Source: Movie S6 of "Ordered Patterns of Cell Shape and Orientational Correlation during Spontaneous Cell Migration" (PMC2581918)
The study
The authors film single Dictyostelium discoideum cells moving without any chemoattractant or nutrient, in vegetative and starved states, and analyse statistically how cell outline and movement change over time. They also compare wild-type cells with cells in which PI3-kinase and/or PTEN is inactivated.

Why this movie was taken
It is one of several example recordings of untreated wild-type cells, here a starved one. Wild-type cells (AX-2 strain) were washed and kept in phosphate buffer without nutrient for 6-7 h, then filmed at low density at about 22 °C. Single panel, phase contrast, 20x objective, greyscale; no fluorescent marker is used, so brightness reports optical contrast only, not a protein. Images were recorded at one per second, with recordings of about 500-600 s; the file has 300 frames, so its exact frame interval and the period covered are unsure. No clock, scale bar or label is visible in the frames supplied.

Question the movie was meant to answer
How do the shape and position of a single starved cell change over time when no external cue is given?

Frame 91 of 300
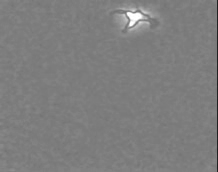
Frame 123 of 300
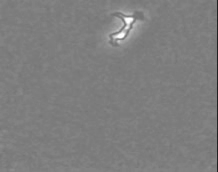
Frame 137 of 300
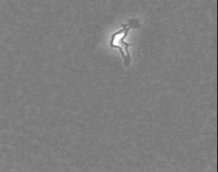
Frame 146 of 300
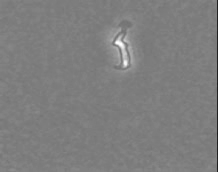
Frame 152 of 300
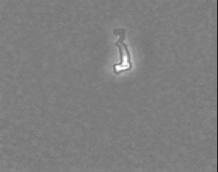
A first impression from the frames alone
Arms that have received the thick cytoplasm are later drained and lose to a rival. Seen: the forward arm fills at about 97-108, stops advancing, then empties to a strand by 116-123 while the flank arm grows and fills. At 163-187 the arm filled first shortens into the flank and a new front spreads near its rival. Inference: moving bulk contents is not the commitment step. Tip activity may decide the winner, and filling may even mark the end of an arm's advance. The background does not predict this reversal. Only two cases in one cell, and the cause is not visible.

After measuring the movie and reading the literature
An amoeba arm can fill and still lose
In 2 of 4 clear two-arm splits, in two crawling Dictyostelium cells, the arm that filled first with thick cell contents emptied again and was pulled back while the other arm took over; in the other 2 the arm that filled first won.

What decides the winner cannot be tested here: no actin, volume or adhesion marker was imaged. What can be counted is whether an arm that receives the thick contents first goes on to win. In four clear splits in two starved cells it lost twice and won twice.

In frames 86-127 the front divides. The forward arm extends thin and dark. Its tip stops near frame 99, with about half its filling still to come, and brightness peaks at 107-109 at three thresholds. From 110 to 116 over 90% of the strong signal goes, while the tip stays within a pixel of its furthest point until 120. The flank arm had already grown about 9 pixels, paused, then advanced again while filling. Arm, body and rival change reciprocally and outlines stay sharp, so focus drift is unlikely. Brightness is still only a rough, partly saturated proxy for thickness.

The first reader's second case, frames 154-187, is doubtful. Both projections are stubs, partly merge, and the left one brightens again later. I did not count it.

A second clear reversal occurs in Movie S5. The lower arm peaks at 196-197 and is empty by 218, while the right side takes over. S4 and vegetative S3 gave no comparable split in the frames seen.

Two splits went the other way. In frames 1-45 of this movie the left arm filled first, part of the time standing still, and won. In S5 frames 248-289 the first-filled arm also won. So filling does not forecast loss. Nor is it strictly a step after extension: the flank arm and the second S5 winner filled while their tips advanced.

In both reversals the rival's tip grew before the drain. But the rival was paused when draining began in one, and stood still through most of it in the other. A causal role for the tip is inferred, not shown.

The likeliest account is the ordinary pseudopod cycle with competition: arms extend and fill, one of two is later withdrawn, and its contents return. The source paper says pseudopodia are retracted or attached; its seven main figures and Fig S5 analyse outlines, correlations and protein location, not arm contents. PMC2668753 already reports Y-splits in which one arm eventually retracts, and PMC7725310 brief extension and filling. What remains new is small: the order of filling need not predict fate. A count over many splits with actin and volume markers would be needed.

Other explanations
1. Filling marks the end of an arm's advance and forecasts loss (first reader's stronger form). FOR: both losers made no net advance after filling (2 of 2), whereas the three winners followed (split A flank, S6 left, S5 248-289) advanced further while or after filling. That is partly circular, since winners are defined by advancing. AGAINST: 2 of 4 first-filled arms won; the S6 left winner also filled from 2,076 to 6,446 almost motionless (x=152-151, frames 21-31) before moving on. So a standing, filling arm does not forecast loss. Probability 0.07.
2. The rival's tip growth decides. FOR: the flank tip grew at 99-107, before the forward arm drained from 110; the S5 right tip went from x=129 to 141 at 188-194, before the lower arm drained from 198. AGAINST: in split A the flank tip was paused (23.3-23.5 px) at 107-110 when the drain began, and the S5 right tip stood at 139-141 during most of the drain (194-212). Growth came earlier, but ongoing tip advance did not coincide with the S5 drain. Untested as a cause; about 0.35 as the mechanism within the best explanation.
3. Optical artefact: the arm lifts or leaves focus. FOR: non-linear, saturated phase contrast and no z data. AGAINST: sharp outlines, narrowing and later retraction, reciprocal change in body and rival. Probability 0.08.
4. Local contraction or lost adhesion empties the arm. In split A the tip stayed at x=106-107 while the arm emptied (frames 110-120), which argues against simple detachment and recoil there. In S5 the lower tip crept back (y 102 at 200 to 95 at 216) as it drained, which allows it. Untestable.

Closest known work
Nearest opened: PMC2668753 (in part). Same: un-cued Dictyostelium; a minority (about 10%) of splits are Y-shaped, both arms protrude and one eventually retracts; growth lasts 12.8 s on average; about 40% of pseudopodia of starved cells are lost; in one-way splits cytoplasm flows into the new and not the old pseudopod. Left as new: only the order, that the arm filled first may be emptied and lose.
PMC7725310 (in part): brief extension and filling with cytoplasm; extending pseudopods inhibit others. No fate by filling order in passages read.
PMC12088397 (in part): model in which pseudopods compete for actin until one wins; no contents measured.
PMC2864235 (in part): outline tracking of protrusion and retraction.
PMC10553818 and PMC7265309 (abstracts only): competing fronts with Rac negative feedback in HL-60 cells; retraction of protrusions in dendritic cells.

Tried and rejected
A plain dark threshold found no tips because the halo raises outline levels; replaced by a local-closing detector, which finds a visible tip but gives stray values: Split C lower tip and left tip at frame 3, split A forward tip at 103-105 and 119-124, and flank tip at 100 in a check. These were not used. Whole-cell segmentation lost thin arms. My earlier rule that filling always follows the end of extension was tested and narrowed: filling overlaps advance in several arms. The idea that filling forecasts loss was rejected (2 of 4 first-filled arms won). Split B was dropped from the count.

